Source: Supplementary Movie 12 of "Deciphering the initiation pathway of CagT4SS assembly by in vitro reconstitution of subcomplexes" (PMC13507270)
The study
The authors purify three Helicobacter pylori proteins (CagX, CagM and the PRC-OMCC part of CagY, all made in E. coli) that belong to the core of the Cag type IV secretion system, mix them in vitro, and study how they come together. No cells are filmed.

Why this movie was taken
It is a close-up of one CagX-CagY ring in an experiment where CagX and CagY were pre-mixed 1:1, immobilised on bare mica, and wild-type CagM (571 nM in the methods) was added. It is high-speed atomic force microscopy in liquid, continuous scanning at 0.15 s per frame, shown as a 5-frame moving average. Single panel. There is no fluorescent marker: colour is height, dark low to white high, with a colour bar at the right running from 0 to about 8-9 nm; its upper value differs between frames. The clock runs from 0.00 to 133.95 s. Scale bar 15 nm.

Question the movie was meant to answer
How does CagM behave at a single CagX-CagY ring over time?

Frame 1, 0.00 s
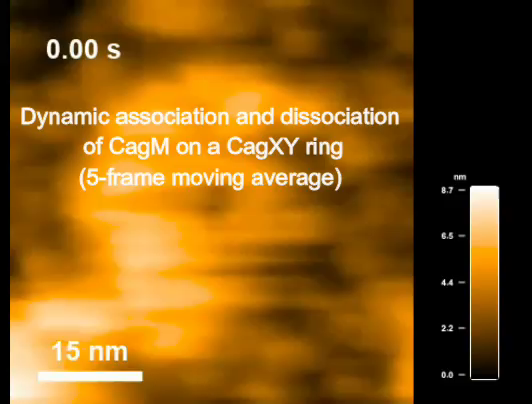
The system is an early piece of the Helicobacter pylori Cag type IV secretion system, the envelope-spanning machine that delivers the oncoprotein CagA into gastric cells. In the bacterium, CagX, CagY and CagM belong to its outer membrane core complex, together with CagT and Cag3. Here, CagX and the PRC-OMCC part of CagY have assembled without cells or membrane and lie on mica, and CagM has been supplied in solution. The experiment asks whether CagM docks on this ring permanently or keeps binding and leaving, which bears on how assembly begins.

CagM has probably bound before the clip starts. In the native complex, the periplasmic ring of CagX and CagY alone is only about 19 nm wide (PMC11024343), and companion recordings of this study show small CagX-CagY rings growing to nearly 40 nm once CagM is added. Here a protein wall already arches over the top and down one flank about 18 nm from the centre, too far out to be CagX-CagY alone. That wall reaches roughly 6-7 nm, whereas the opposite flank is near 3 nm and poorly defined, so the CagM rim looks uneven or incomplete. A still taller mass beside the ring's base is probably a neighbouring assembly or aggregate. The title hides part of the ring, and averaging blurs subsecond motion.

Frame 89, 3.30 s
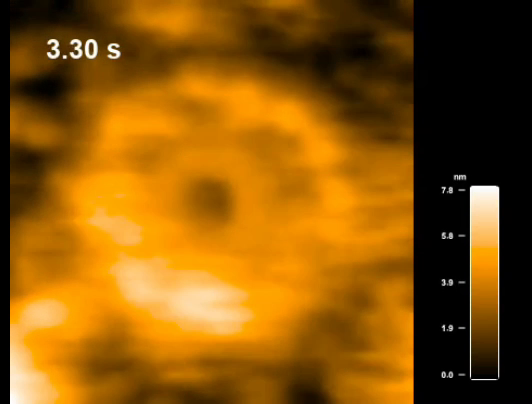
The assembly now reads as two nested rings: a CagX-CagY collar about 19 nm wide around a pore of roughly 6 nm, and an outer rim that brings the whole to about 40 nm. The collar matches the width of the native CagX-CagY periplasmic ring (PMC11024343), and CagX-CagY rings filmed without CagM in this study lack anything at the rim's distance, so the rim is probably CagM. The streaked, poorly defined flank at the start was therefore unstable rim protein or poor tip tracking, because the collar and much of the rim are clear by 1.95 s.

The rim's occupancy is uneven and changing. A mass about 2 nm taller than the collar first sat along one flank, then lay mainly at the base by 1.95 s and has persisted there. The low side flank filled by about 1 nm relative to the collar, between 2.70 and 3.30 s, ending level with it. The collar hardly changed, so the height scale cannot explain this. CagM docking would fit, although rim protein settling into place could look the same. The pore stays open, so the added material has not capped it.

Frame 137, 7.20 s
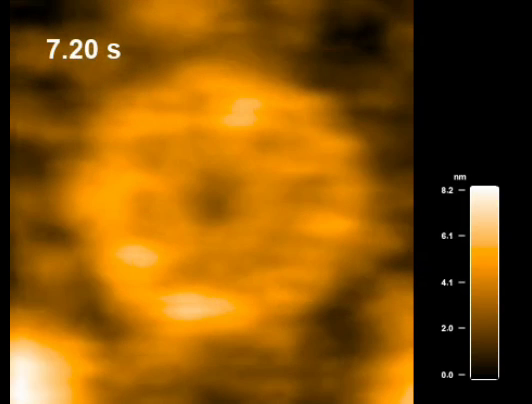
The CagM rim loses most of its tall mass and becomes more even, so the extra protein there was only loosely held. The loss is concentrated between 4.05 and 4.80 s, when the base falls by about 1 nm relative to the collar. It is real, because the collar keeps its height and the height scale fell over that step, which should have made an unchanged mass look larger. A small neighbouring mass on the mica disappears in the same step, showing that other weakly attached protein is mobile too.

What remains by 7.20 s is a few small peaks of about 6-6.5 nm on a rim near 5 nm. Two keep roughly the same places, at the base and lower flank, from about 5.25 s, while a third recurs on the upper rim. A few CagM molecules lingering or rebinding at fixed sites would explain this, but rim protein tilting or removal by the tip could too.

The rim keeps its outline, so the lost material was an extra layer rather than what holds the rim together. The CagX-CagY collar and its pore keep nearly the same depth, and nothing caps them.

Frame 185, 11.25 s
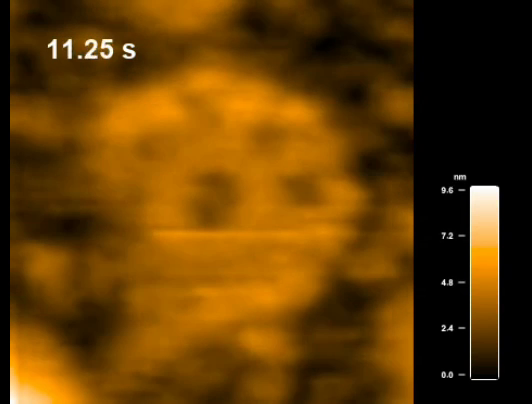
The ring now sheds a whole stretch of CagM rim, on the flank nearer the neighbouring mass, while its CagX-CagY core stays put. The small peaks at the base and on the upper rim kept returning near the same sites, at about 6-7 nm, until 9.30 s, which fits preferred docking sites better than random debris. Between 10.05 and 11.25 s the flank nearer the mass and its lower continuation, which still carried a peak near 5.8 nm, fall to about 3-4 nm and lose their edge. They drop by 1.6-2 nm relative to the collar, so the rising height scale cannot explain it. The base dips only slightly, and the upper rim is unchanged.

The pore and collar survive, and small pits now open between collar and rim, suggesting spoke-like connections. CagM leaving the periphery and exposing the CagX-CagY scaffold fits best, because the lost stretch lies beyond the width of a CagX-CagY ring. However, a sharp scan-line break crosses the ring from 10.80 s, with streaks below it, so the tip may have displaced protein there.

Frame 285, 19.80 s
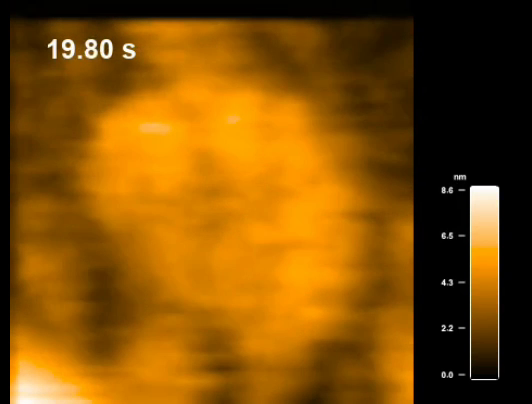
The rim now loses and regains protein in whole segments, as expected if CagM binds reversibly around a more durable CagX-CagY core. The loss on the flank nearer the neighbouring mass proves lasting: that flank and its lower part stay 1-2 nm below the collar throughout. The base, which only dipped at 11.25 s, is back by 12.75 s beside a sharp collar and open pore, and forms a continuous band near 6 nm.

Then the base and lower side flank empty almost completely. Between 15.60 and about 16.3 s they fall from near 5-6 nm to 2-3 nm, close to the bare mica, and the side flank drops by about 1 nm, while collar and upper rim keep their height. The segment stays empty for about a second. By 18.30 s the side flank and its lower part are refilled, but the base regains only part of its protein.

By 19.80 s the rim is broad on the side flank and upper rim, with peaks of about 5.5-6 nm. CagM rebinding is the likely cause, though detached rim protein swinging back could look similar. The pore is nearly lost from view, but the whole image is blurred and streaked, so this does not show capping.

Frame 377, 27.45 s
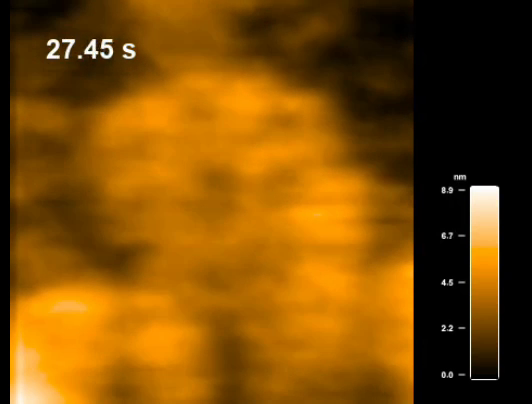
The ring mostly holds the rim occupancy it had regained; its apparent thinning is shared by the whole image. From 19.80 to 23.55 s, small peaks of about 5.5-6 nm recur at the upper rim, joined by one on the side flank. The striking rise at 21.15 s is mostly a lower height scale, not a burst of binding. By 24.90-26.10 s the peaks look weaker, but the CagX-CagY collar and the mica drop by about as much, so the side flank and its lower part keep the same height relative to the collar. Only the upper rim may lose a little CagM by 26.10 s, less than about 0.8 nm. CagM therefore stays several seconds on the side flank and upper rim, while the flank nearer the neighbouring mass and the base remain underfilled.

The pore reappears by 22.35 s and stays visible, so its earlier fading was blur or transient cover. Between 26.10 and 27.45 s, protein of about 5-6 nm spreads from the neighbouring mass towards the ring's base. It is probably mobile CagM or another assembly shifting on the mica; the ring's own base stays low and ill-defined, so this is not clearly docking.

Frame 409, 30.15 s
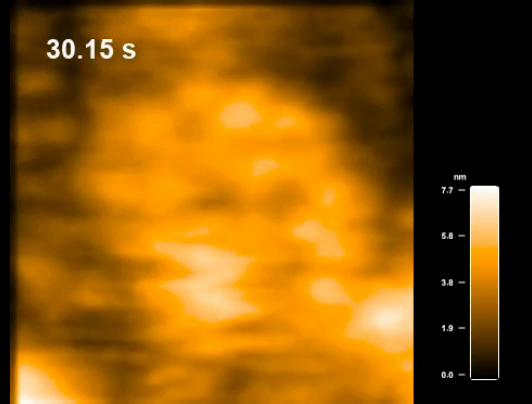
The ring's base refills with protein just as the mass lying beside it on the mica disperses, so protein may be passing from a mobile surface pool onto the CagX-CagY scaffold. The neighbouring mass stays near 5-6 nm until 29.10 s, thins by 29.70 s and is mostly down to 2-3 nm by 30.15 s, while the base climbs from about 3-4 to 6-6.5 nm. The falling height scale cannot explain that. CagM docking is the likely reading, but no molecule is followed across the gap, and the ragged edge suggests loosely held protein or tip drag.

Not every encounter leads to stable binding. A mass of about 7-8 nm sweeps over the opposite lower flank at 28.35 s and has largely gone by 28.95 s, leaving the flank intact. It is probably a cluster or neighbouring assembly swinging in, or protein pushed by the tip. The new peaks on the upper rim mostly reflect the lower scale. The pore and a pit beside it remain uncapped.

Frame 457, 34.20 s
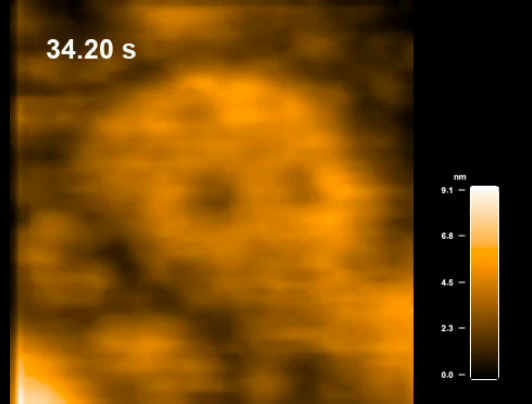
The ring's base gives up the protein it had just gained, again exposing the collar and pore, so that binding was very short. By 31.35 s the outer base has already fallen from level with the upper rim to slightly below the collar, leaving a ragged remnant further in. By 32.85 s it lies about 2 nm below the collar, so this segment was occupied for only about a second. As it empties, the mass beside it on the mica is back in its former place by about 31.95 s, near 5.5-6 nm.

This mirrors the earlier swap, which would fit CagM shuttling between the rim and a surface pool. But the filling coincided with ragged, streaked scans, so I favoured docking too strongly at 30.15 s: the tip may have smeared a neighbouring assembly into the base.

The upper rim and side flank hold their CagM longer. Their peaks seem to fade by 34.20 s, but collar and mica drop together, and relative to the collar neither site has lost anything. The lower side flank does start to empty, falling to about 0.6 nm below the collar by 34.20 s. The pore and the pit between collar and side flank stay open, consistent with a durable CagX-CagY core and an unevenly occupied CagM rim.

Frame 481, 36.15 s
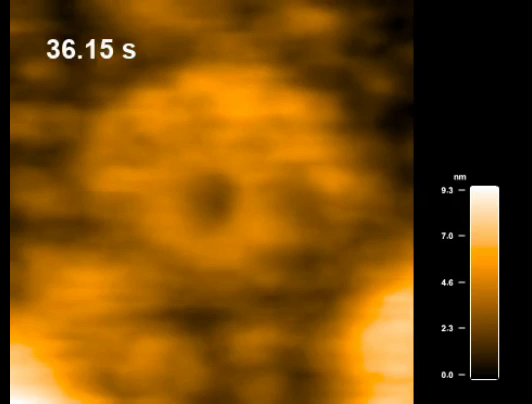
The ring's side flank sheds its outer segment within about 0.6 s, while the CagX-CagY collar and pore stay in place, more evidence that the CagM rim is the exchangeable part. Until 35.40 s this flank stands near 5.5 nm at its highest and forms the outer wall of the pit. By 36.00 s most of it is about 3.5-4 nm, a drop of about 1 nm relative to the collar, so the pit opens into a broad low area, leaving one small peak higher on the flank. Collar and mica hardly change, so neither the height scale nor an offset explains this.

The loss spreads upwards from the ring's lower side. The lower side flank, already emptying, goes from about 1 nm below the collar at 34.95 s to 2 nm below it by 36.00 s, and the base is near bare mica throughout. CagM leaving in sequence from neighbouring sites fits, as does one flexible piece of rim peeling off.

A mass of 7-8 nm settles beside the flank and base by 34.95 s and stays. It is probably a neighbouring assembly or aggregate shifting on the mica. It arrives about a second before the side flank's loss, so contact or tip disturbance may have contributed. The upper rim holds its protein.

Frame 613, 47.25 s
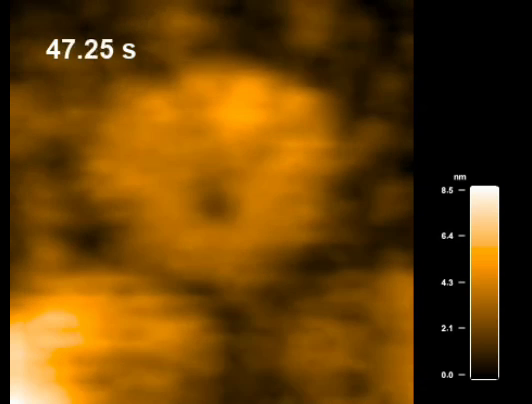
The ring settles into a lopsided state, with CagM held around its upper half while the lower half is bare. Base and lower side flank lie about 2 nm below the collar, near the level of the mica, through the whole interval, so the CagX-CagY collar stands alone there. The side flank's last peak, near 5-5.5 nm, persists to 39.90 s, then fades by 41.70-43.50 s. The upper rim still reaches about 6 nm at 45.45 s, with pits between rim and collar. CagM dwelling longer at some sites would fit, perhaps through cooperative contacts with neighbours. Uneven CagX-CagY docking sites or attachment to the mica could produce the same asymmetry.

The mass beside the flank shrinks from 37.95 s and is largely gone by 43.50 s. The flank does not recover, so contact with that mass now looks less important than I suggested at 36.15 s, and its dispersal brings no obvious gain at the ring.

At 47.25 s the pits look filled and the pore shrinks, but the whole ring is blurred and no taller, so this is not clear rebinding.

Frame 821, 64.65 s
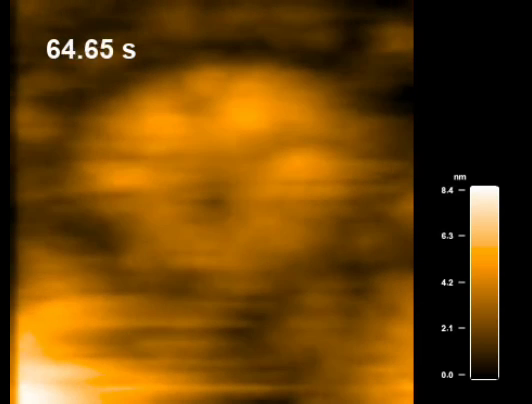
The ring stays in its lopsided state for another 17 s, so the uneven CagM rim now looks like a lasting feature rather than a passing moment. From 50.25 to 61.80 s the CagX-CagY collar and pore are clear, and a pit reopens between collar and rim, confirming that their fading at 47.25 s was blur. The upper rim holds protein throughout, while base and lower side flank stay about 2 nm below the collar, essentially bare.

The upper rim is built of discrete lobes about 13 nm from the centre and 45-50 degrees apart, roughly 10 nm along the rim, probably CagM units on repeating scaffold sites. One lobe is always the tallest, reaching about 6.5-7 nm at 58.80 s. It never drops to collar height, so its site is either continuously occupied or refilled faster than the averaging can show; a lobe on the flank is lower and more intermittent.

The neighbouring mass withdraws its low lobe from beside the base between 53.10 and 56.10 s, yet the base gains nothing lasting. This weakens my idea of direct transfer from that mass. At 64.65 s streaking crosses the whole image, so the faint pore is not evidence of capping.

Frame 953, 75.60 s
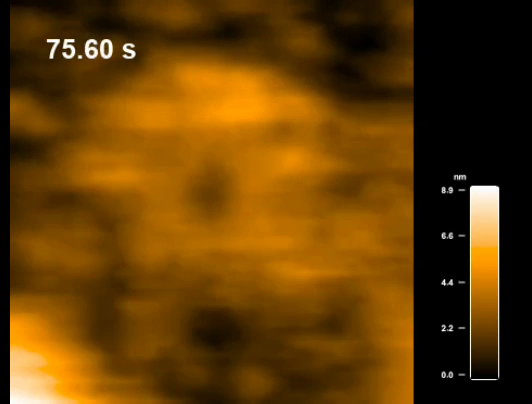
The ring keeps the same lopsided CagM occupancy for another 11 s, so the difference between its two halves has now lasted about 40 s. Pore and collar are clear in most views from 66.60 to 73.95 s, confirming that the faint pore at 64.65 s was streaking.

The favoured upper-rim site again carries the tallest peak, near 6 nm and about 1.2-1.5 nm above the collar, while neighbouring peaks and small pits between them vary. CagM staying longer there than at neighbouring sites would fit. Unlabelled height cannot tell one long-lived molecule from rapid replacement.

Protein on the mica is more mobile. The lobe beside the base spreads until 70.20 s, then retracts by 72.15 s; a mass on the opposite side stands tall from 66.60 to 73.95 s and is largely gone by 75.60 s. Neither change refills the lower rim, so nearby protein alone does not ensure docking. At 75.60 s material near 4 nm blurs the lower side flank, too low and streaked to count as binding.

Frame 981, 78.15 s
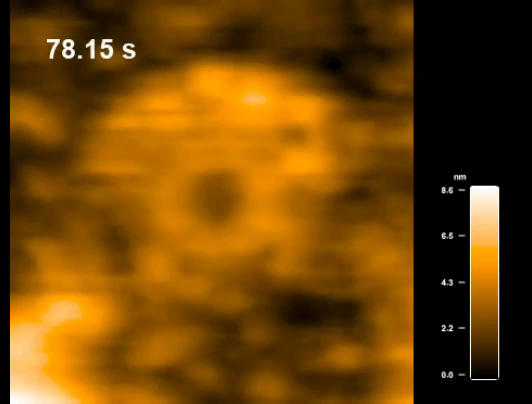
A bulky protein assembly lands against the ring's depleted lower flank and leaves within about two seconds, so contact with the CagX-CagY scaffold again fails to become stable docking. By 76.20 s it forms two joined lobes near 7 nm, reaching from the flank onto the mica over more than half the ring's width. That is probably too large for one CagM; a CagM cluster or a mobile neighbouring assembly fits better. The faint material I dismissed at 75.60 s may have been its averaged-in arrival.

The assembly still stands near 6 nm at 76.95 s, although the raised height scale makes it look weaker. It breaks into streaks by 77.40 s, as expected for loosely held protein or tip drag, and is gone by 78.15 s, leaving the flank low again.

The collar and pore stay in place throughout, and the upper rim keeps its protein, with the favoured site again near 6.5 nm. The lopsided occupancy therefore survives the encounter.

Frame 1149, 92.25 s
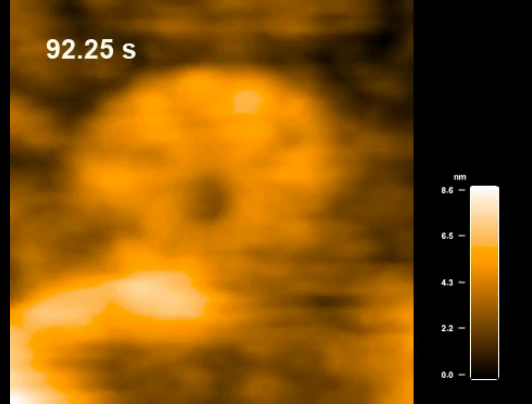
The ring regains a stretch of CagM rim on the flank nearer the neighbouring mass, before a bulky protein assembly reaches its base. That flank rises steadily from about 0.5 nm below the collar at 86 s to slightly above it by 89.70 s, with peaks of 5-5.5 nm, and stays filled at 92.25 s. The collar hardly changes meanwhile, so this is a local gain, and no arm lay against the flank beforehand. The returning protein forms a lobe at the same place on the rim as one seen at 6-9 s, which fits CagM binding from solution to a fixed site next to already occupied rim.

The base stays bare, about 2 nm below the collar, until 91.50 s. By 92.25 s a two-lobed arm near 7 nm stretches from the neighbouring mass across the mica, with a shoulder of about 5.5-6 nm touching the lower rim zone. At roughly 30 nm long, it is far too big for one CagM. A CagM cluster or part of another assembly swinging in is more likely, and nothing yet shows that it has docked. The favoured upper-rim site remains the tallest part of the rim, and the pore is open.

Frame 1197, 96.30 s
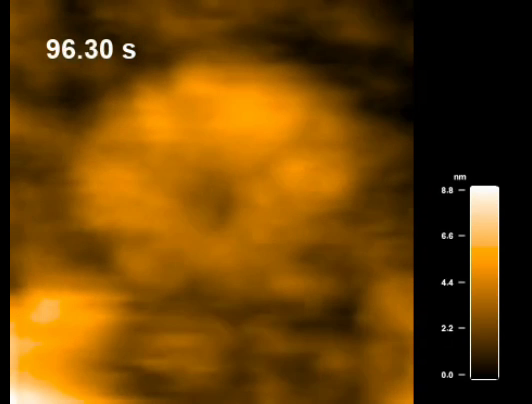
The bulky protein assembly lets go of the ring's base, so this is another contact that did not become stable docking. Its inner lobe still stands near 7 nm at 92.70 s, then drops to about 5.5-6 nm by 93.60 s, more than the larger height scale explains. The remainder thins over the next two to three seconds to roughly 3 nm, leaving only the part rooted in the neighbouring mass. A quick loss followed by a smeared decline fits a loosely held CagM cluster breaking up, or a flexible assembly swinging away, perhaps helped by the tip.

As it clears, low knobs near 3.5-4 nm show along the lower rim zone. Similar knobs lay there before the arm arrived, so they are not left behind by it; they lie outside the width of CagX-CagY alone and may be sparse or low-lying CagM.

The flank nearer the mass stays filled at about 5 nm, so its earlier gain outlasts the contact. The favoured upper-rim site also stays filled, near 6 nm until 95.55 s. At 96.30 s the ring is blurred, but that site is still about 1.5 nm above the collar; only the fainter pore is inconclusive.

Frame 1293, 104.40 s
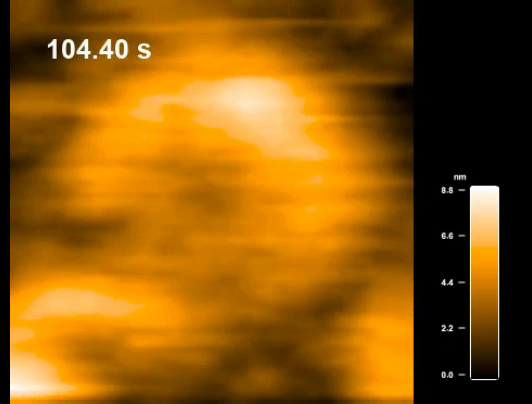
The CagM rim suddenly carries much more protein by 104.40 s, after about seven seconds of its usual lopsided occupancy. The upper rim rises from roughly 5.5-6 nm at 102.90 s to about 7.5-8 nm, centred on the favoured site, and the side flank jumps from about 1 nm below the collar at 103.80 s to 1 nm above it. The CagX-CagY collar keeps its height, so the gain belongs to the rim. A cluster of CagM joining already occupied rim would fit, but the broadened outline, streaks and hidden pore could also come from a loose aggregate or tip disturbance, so neither stable docking nor capping is shown.

Before this, the pore and the favoured peak are clear at 97.50 s, so the faint pore at 96.30 s was blur. Low knobs near 4 nm recur along the lower rim zone. They lie outside the width of CagX-CagY alone, so they may be sparse CagM beside an otherwise bare collar. The flank nearer the neighbouring mass keeps its earlier gain.

That mass extends a new arm over the mica between 100.35 and 101.55 s, but a low gap still separates it from the ring's base.

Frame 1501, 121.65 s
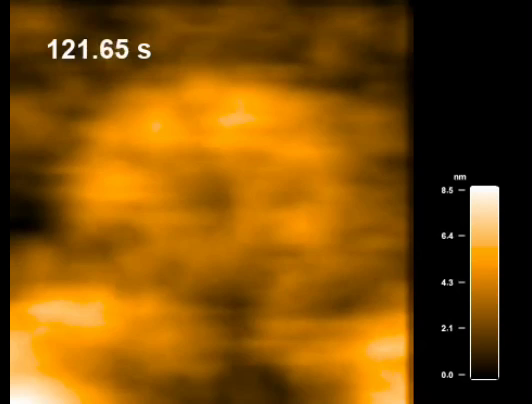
The ring turns its burst of extra protein into fuller, patchier occupancy, and the long-empty side flank stays refilled. Within half a second of 104.40 s the burst spans the whole arc from the favoured site to the lower side flank at about 8 nm, while the collar stays near 4.5 nm. The upper end clears first, by 106.80 s; the flank holds about 7.5 nm until 107.40 s, then drops by nearly 3 nm by 108.30 s. A CagM cluster laid along the rim that mostly detaches would fit, but so would protein pushed by the tip.

The burst leaves part of itself behind. The side flank, about 0.8 nm below the collar for over a minute, remains slightly above it to 121.65 s, with a lobe where one lay at 6-15 s. The lower side flank is also fuller, though declining by 121.65 s. Peaks of 6-6.5 nm mark the favoured site, its neighbour and both flanks; the flank nearer the neighbouring mass is strong at 112.95 and 120.00 s. The base stays bare. CagM remaining bound at scaffold sites is the likely reason.

The pore is clear at 107.10 s and visible at 121.65 s, so the burst did not lastingly cap it. The lopsidedness is therefore partly reversible.

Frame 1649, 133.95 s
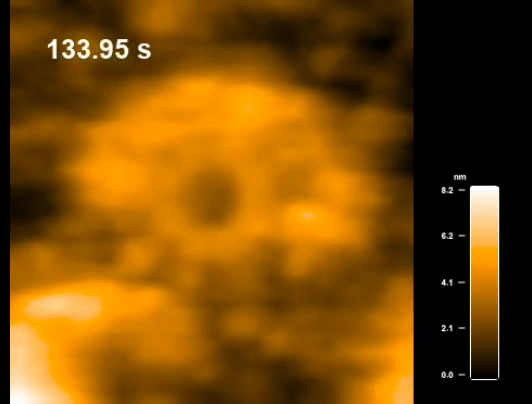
The ring rises and falls in short pulses and ends with its core intact and its CagM rim unevenly filled. Patches near 7-7.5 nm gather at the favoured site at about 122.25 and 123.75 s. By 125.70-126.45 s they merge at roughly 8 nm and extend down to the flank nearer the neighbouring mass. This is gone by 127.05 s. Unlike the burst at 104.40 s, the collar and pore rise by nearly 1 nm too, and the favoured site gains little relative to the collar. Extra CagM on the upper rim and near flank is possible, but streaked scanning or protein drifting over the whole ring explains the shared rise as well.

The pore is visible again from 127.05 s, so nothing lastingly caps it. The side flank keeps its refill, with a peak near 5.5-6 nm at 132.00-133.95 s and a wall again outside its pit. The lower side flank loses the protein it had gained, falling to about 1.5 nm below the collar by 132.00 s, and the base stays bare.

Over the whole movie, a durable CagX-CagY collar with a changing outer rim best fits reversible, site-biased CagM binding rather than permanent docking of every segment.

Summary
A CagX-CagY collar about 19 nm wide surrounds an open pore and carries an outer rim, about 40 nm across, that is probably CagM; the rim is already present when the clip starts. The collar persists while the rim gains and loses segments. The flank nearer the neighbouring mass empties at 10-11 s and stays low; the base and lower side flank empty at about 16 s and partly refill by 18.30 s; the base refills at 30.15 s for about a second. The lower side flank and then the side flank are lost between 34 and 36 s.

From about 36 to 104 s occupancy is lopsided: a filled upper rim and a bare lower half. The flank nearer the mass refills at 86-90 s, at its old site. Bulky assemblies touch the empty rim near 76 and 92 s without docking. At 104.40-107.40 s a burst near 8 nm sweeps the upper rim and side flank and leaves the side flank filled to the end. A second rise at 125.70-126.45 s lifts collar and pore too. At 133.95 s the pore is open and the base bare.

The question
Largely answered for one ring: CagM binds around the CagX-CagY ring segment by segment, reversibly and unevenly. Some segments last about a second (base, 30.15 s), while the favoured upper site never drops to collar height after 36 s. The collar's steadiness while 15.60 s gives way to 17.10 s, or 35.40 s to 36.00 s, shows this best, and CagX-CagY rings filmed without CagM lack this outer rim. Nothing lastingly caps the pore. Remaining limits: height is unlabelled, tip drag may help some losses and gains, averaging over about 0.75 s hides faster exchange, and one ring gives no reliable rates or affinity.

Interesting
First, rim lobes recur at the same places, 45-50 degrees apart: lost segments on both flanks return where they were at 6-15 s, and one site is always the tallest part of the upper rim. The collar probably fixes the docking sites, and bound CagM may stabilise its neighbours. Confidence in the fixed sites is moderate; in cooperativity, low. Dwell times per site across many rings and a CagM titration would test this.

Second, bulky assemblies repeatedly touch the empty rim yet leave within seconds (76.20-78.15 and 92.25-96.30 s), whereas the burst at 104.40 s left protein behind. CagM clusters may dock well only beside occupied rim, or these may be other loose assemblies. Confidence in their identity is low. Mass photometry and imaging of CagM alone would help.

Third, pits recur between collar and rim, as at 133.95 s, suggesting that CagM touches the collar through spokes; in the native complex, CagM and CagT form spokes linking central CagX and CagY to outer Cag3 (PMC11024343). Confidence is low to moderate. Averaging many rings, or cryo-EM of the three-protein assembly, could test it.

